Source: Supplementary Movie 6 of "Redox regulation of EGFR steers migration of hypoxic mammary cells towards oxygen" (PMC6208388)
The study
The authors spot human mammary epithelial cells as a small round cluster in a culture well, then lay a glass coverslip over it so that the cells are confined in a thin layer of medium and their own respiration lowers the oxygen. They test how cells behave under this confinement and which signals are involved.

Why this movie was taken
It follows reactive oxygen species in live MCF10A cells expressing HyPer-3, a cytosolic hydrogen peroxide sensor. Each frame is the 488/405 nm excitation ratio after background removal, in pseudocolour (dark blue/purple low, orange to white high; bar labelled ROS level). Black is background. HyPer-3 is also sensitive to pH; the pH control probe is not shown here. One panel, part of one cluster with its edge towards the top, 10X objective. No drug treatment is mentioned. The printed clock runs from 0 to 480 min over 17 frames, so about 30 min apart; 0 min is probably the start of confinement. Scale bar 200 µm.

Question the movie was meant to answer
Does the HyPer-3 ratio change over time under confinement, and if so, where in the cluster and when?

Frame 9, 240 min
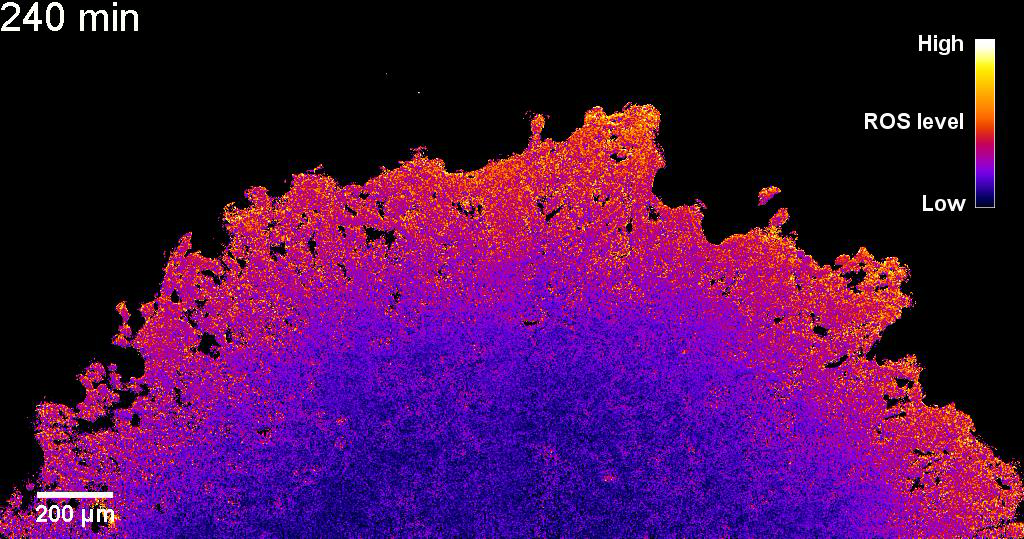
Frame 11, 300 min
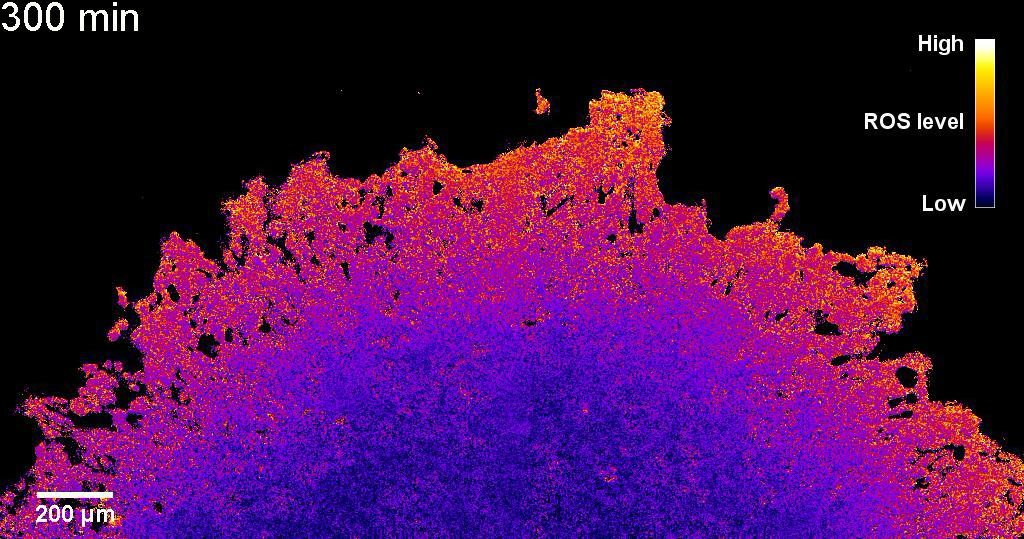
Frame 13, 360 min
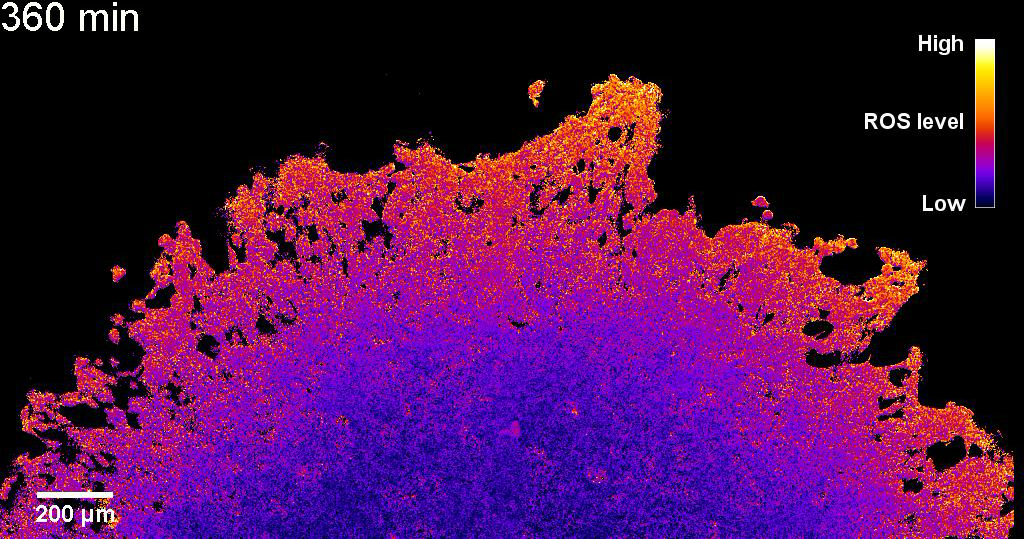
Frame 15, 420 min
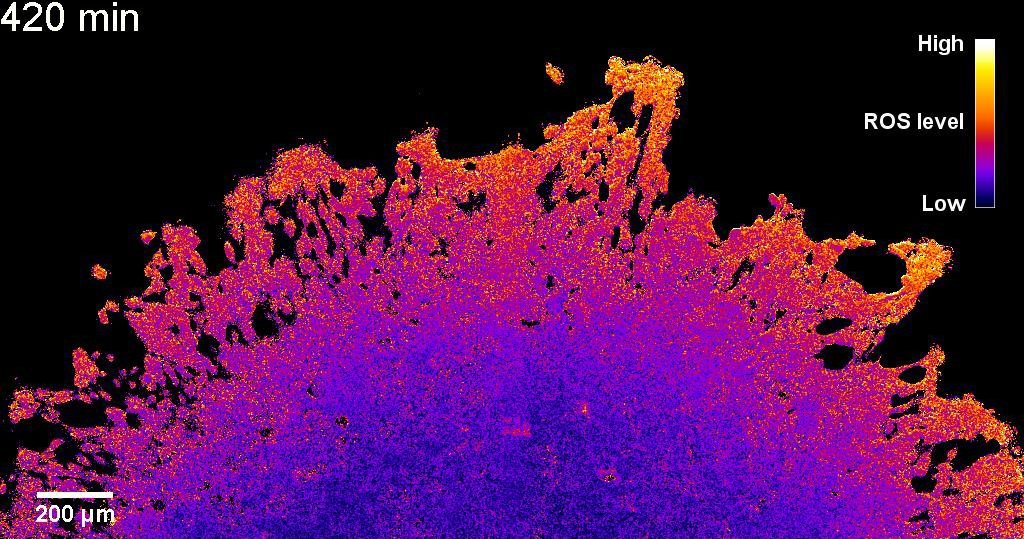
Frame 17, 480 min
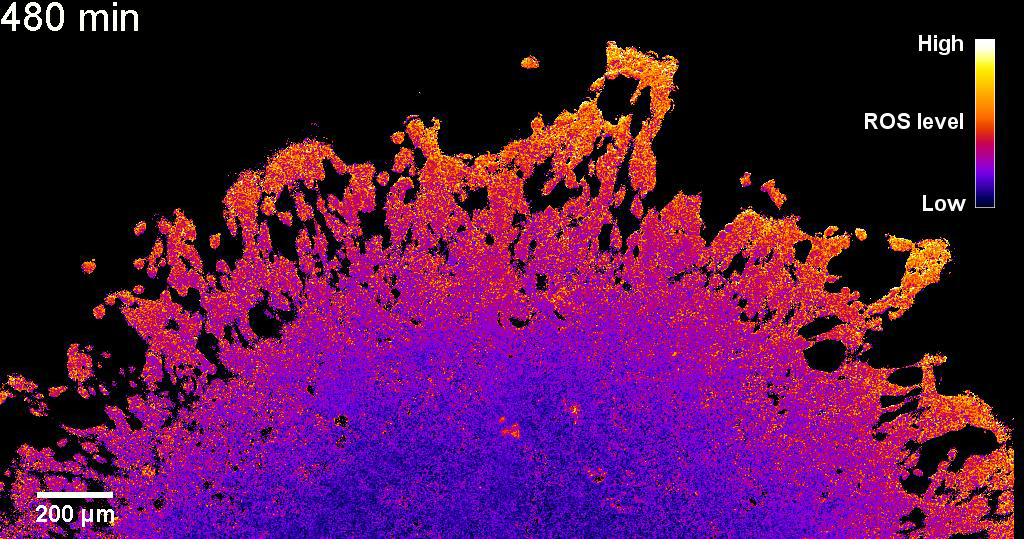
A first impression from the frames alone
The sheet opens behind its front rows, in a belt that later reaches deeper. Seen: at 240 min, gaps behind the top margin lie in a rough arc of similar depth, about 100-150 µm in, while the rows at the edge stay largely continuous. Further gaps then appear deeper, reaching the inner transition by 480 min. The tallest lobe and right-flank tip both end with a large hole behind a coherent front. Inference: cells may separate where speed changes most steeply between fast outer cells and slow inner cells, rather than where the ratio is highest. The inward spread of gaps could then follow the inward shift of the redox or oxygen transition. Tension building up behind a pulling front is an alternative that needs no redox input.

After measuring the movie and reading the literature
Cell sheet opens behind its oxygen-seeking front
In one covered patch of breast cells running short of oxygen, holes open just behind the outward-moving edge, an early stage of the ring separation the authors already show; why the holes form there is not settled by the movie.

What cannot be settled comes first. Whether stretching, redox state or junction loss makes the holes needs force, junction or perturbation data, and none is available. The pH control of this experiment (Supplementary Fig. 10a) could not be opened.

The holes are real, but the belt is looser than described. Of 44 new holes along the upper margin, 23 arise 50-200 µm behind the front, 16 within 50 µm and 5 deeper. Early ones are mostly near the edge; from 240 min, 20 of 32 lie in the belt. By area the belt is clear: at 240 min almost nothing is open at 50-100 µm, 2% at 100-150 µm and nothing past 200 µm; by 480 min a quarter of the 50-200 µm zone is empty. Both named lobes end with a large hole behind a coherent front. The left flank instead frays at its edge.

The later deepening is largely the front moving away. In fixed coordinates the inner limit of the holes shifts about 50 µm, while the interior redox contour shifts 180 µm. So holes do not follow the interior transition. I first claimed more, that they avoid the steepest ratio slope; rechecking shows a second steep zone near the edge, where many late holes begin (23 of 33 across the field). That claim is withdrawn.

Outward speed falls sharply over the outer 200 µm before most holes open. Across the field 69 of 93 births fall in the steepest quarter of velocity drop and 49 of 93 in that of ratio slope, but both quantities and the births favour shallow depths. The difference is large at 240-360 min (31 against 13 of 36) and gone later (22 against 23 of 33). Sector by sector, early velocity drop predicts nothing. Stretching is plausible, not shown.

Other clusters support a link with confinement. An outer peak behind a trough appears in 10 of 12 sectors of a confined cluster at 16 h and 0 of 12 unconfined, but in only 1 of 12 at 8 h, so the timing here is not replicated. One directionless IS#1 cluster stays mostly closed to 20 h.

The paper reports border cells detaching from about 4 h, plots the trough (Fig. 1h), shows these holes in Fig. 4e and shows the outer peak missing in IS clones (Fig. 5e). A directed wave leaving undirected cells behind is known for self-generated gradients and covered Dictyostelium. What remains is the depth and timing of the first holes in one cohesive sheet: modest.

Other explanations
(1) Holes placed by the redox gradient, about 15%. My first draft said holes stay outside the steepest ratio slope; that was too strong and is withdrawn. The ratio has an interior transition and a second steep zone within about 100 µm of the edge, which that draft excluded; the edge zone is the global maximum in most frames tested. Late births often fall there (field 23 of 33 in the top quartile). What survives is narrow: holes do not follow the interior transition inward (0.2 contour moves 180 µm, inner void limit about 50 µm), and larger ratio drop by sector goes with fewer early holes (rho -0.56, p=0.025, one of eight uncorrected tests). An indirect redox role through directionality is compatible (Fig. 4a). The pH control probe could not be examined. (2) Pre-existing weak spots choosing where holes start, about 25% as main determinant of position: early void predicts late void by sector (rho 0.54, p=0.03; one of eight uncorrected tests) but not void at 240-360 min (0.24, p=0.38). (3) Loss of adhesion: paper reports EMT markers at 6 and 24 h; not separable. (4) Mask, bleaching or drift, under 5% for the gaps as a whole. (5) Coverslip pressure, unlikely: the supplement reports outward migration with 50 µm spacers.

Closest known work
PMC6208388 (opened, source): same separation shown and plotted; this adds only depth and timing of the first holes in one cluster. PMC4794234 (opened): self-generated gradients give a denser directed front wave and undirected cells left behind, in simulation and real cells under agarose; same logic, individual cells, no sheet to open. PMC8378850 (opened): nearest independent assay, Dictyostelium under a coverslip, dense ring with fourfold fewer cells behind and bias confined to the ring region; not a cohesive sheet. PMC9667613 (opened): same assay with MCF10A and tumour cells; no hole analysis in passages read. PMC11525174 (opened): stretched suspended MDCK sheets crack at about 300% strain, mostly from free edges; imposed stretch. PMC4196730 and PMC13469578: abstracts only. Left as new: the hole-by-hole depth and timing in a cohesive confined sheet.

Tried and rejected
Withdrawn after recheck: 'holes stay outside the steepest ratio slope'. Upper-margin births lying outside the interior slope peak number 36 of 44, but only 7 of 14 at 390-480 min, because the peak-finder then switches to the edge zone; not used. Failed: Movie 3 bright-field segmentation (grid lines). Negative: sector test of early velocity drop and of edge ratio. Movies 2 and 7 show no clear trough by 8 h, so the exact timing is not replicated; Movie 2's resolution (18 µm/px) may hide early holes. Sector thresholds in a check were my choice, applied equally to both panels. No perturbation data available.

